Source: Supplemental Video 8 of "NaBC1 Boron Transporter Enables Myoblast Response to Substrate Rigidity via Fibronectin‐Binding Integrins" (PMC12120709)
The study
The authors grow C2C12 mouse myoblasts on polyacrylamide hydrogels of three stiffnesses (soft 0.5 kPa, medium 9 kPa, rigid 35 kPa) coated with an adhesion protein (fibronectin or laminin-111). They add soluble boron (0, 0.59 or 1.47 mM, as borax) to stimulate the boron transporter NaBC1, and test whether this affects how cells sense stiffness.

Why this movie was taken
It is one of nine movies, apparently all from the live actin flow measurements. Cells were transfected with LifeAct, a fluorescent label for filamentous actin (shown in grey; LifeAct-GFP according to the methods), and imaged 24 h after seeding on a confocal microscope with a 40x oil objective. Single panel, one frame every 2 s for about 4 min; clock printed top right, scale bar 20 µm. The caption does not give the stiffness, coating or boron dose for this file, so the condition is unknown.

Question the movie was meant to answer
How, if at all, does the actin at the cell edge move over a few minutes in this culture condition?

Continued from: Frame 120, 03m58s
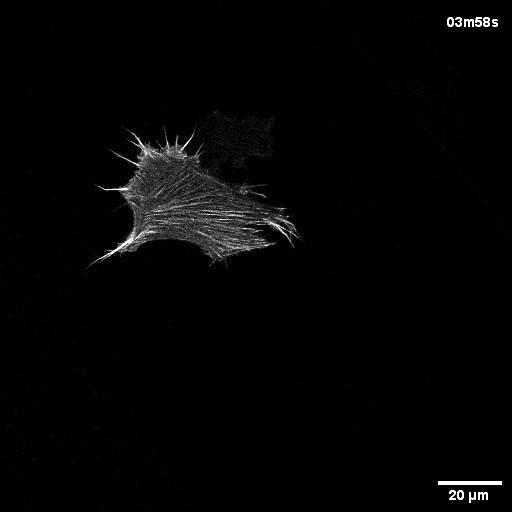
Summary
In this C2C12 myoblast, actin assembly at the edge is opposed by membrane resistance and myosin pulling, and adhesions probably carry the load into the gel. LifeAct shows long stress fibres ending at a serrated margin, taut concave edges and a rim bearing filopodia. From 00m00s to 03m58s the cell stayed spread, the stress fibres kept their layout, and the lobe's rim ended within about 1 µm of where it began, with local advances and withdrawals of up to 1.5 µm. The forces were nearly balanced.

The protrusions, however, were remodelled. The flank filopodium was drawn in by about 2 µm at 8 to 10 nm per second. Two filopodia on the lobe's shoulder came together by about 02m56s. The upper spike below the neighbour pivoted by about 20° until about 02m56s and then stopped. One splayed bundle gave way from about 03m00s to 03m32s, in two quick moves with slower creep between them, nearly 2 µm in all. A thin spike came into view on the concave edge at about 03m30s. LifeAct brightness rose and fell by about 10% with no lasting decline, so bleaching does not explain these changes.

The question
The movie answers this partly. The visible texture of the stress fibres and the lobe's rim moves by less than about 2 nm per second, and no arcs travel inward. Flow at 20 to 100 nm per second should have shown if it carried a tenth of the rim's signal, and none did. A dense, unresolved meshwork could still flow unseen, because LifeAct labels it too evenly and the video is compressed. The clearest rearward movement is in the flank filopodium, whose bend and tip moved inward together, so the shaft probably moved as a unit. Its rate is at the slow end of the 10 to 120 nm per second reported for rearward flow in other cells (PMC7296148). Slow, clutch-restrained flow is therefore plausible, but with the condition unknown, no effect of stiffness, coating or boron can be inferred.

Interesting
1. The flank filopodium's bend came in by 1.9 µm and its tip by about 2 µm, leaving the length between them nearly constant. This points to rearward pulling of the shaft rather than loss of actin at the tip. I am sure of the movement, less of the cause, because a bend can also travel along a fixed shaft. Photobleaching marks on the shaft would decide.

2. Filopodia slid sideways and two came together, while the base of another moved farther than its outer shaft. The outer part is probably held by the matrix while rim actin carries the base. In other cells, rim flow makes filopodia drift, collide and merge (PMC7296148). I am sure of the sliding, but the inner filopodium of the pair also shortened. A tip marker such as myosin X, plus paxillin, would show which parts are anchored.

3. The splayed bundle moved at 70 to 80 nm per second, paused and moved again, as if an anchor slipped and caught. I am sure of the timing and moderately sure of stick-slip. Traction force microscopy with labelled adhesions would show whether force fell at each move.

4. The faint neighbour's far margin drew back by 1 to 2 µm while its margin facing the bright cell's spikes advanced by about 1.5 µm. Its shape is changing more than the bright cell's outline, but it is dim. A membrane dye would test this.

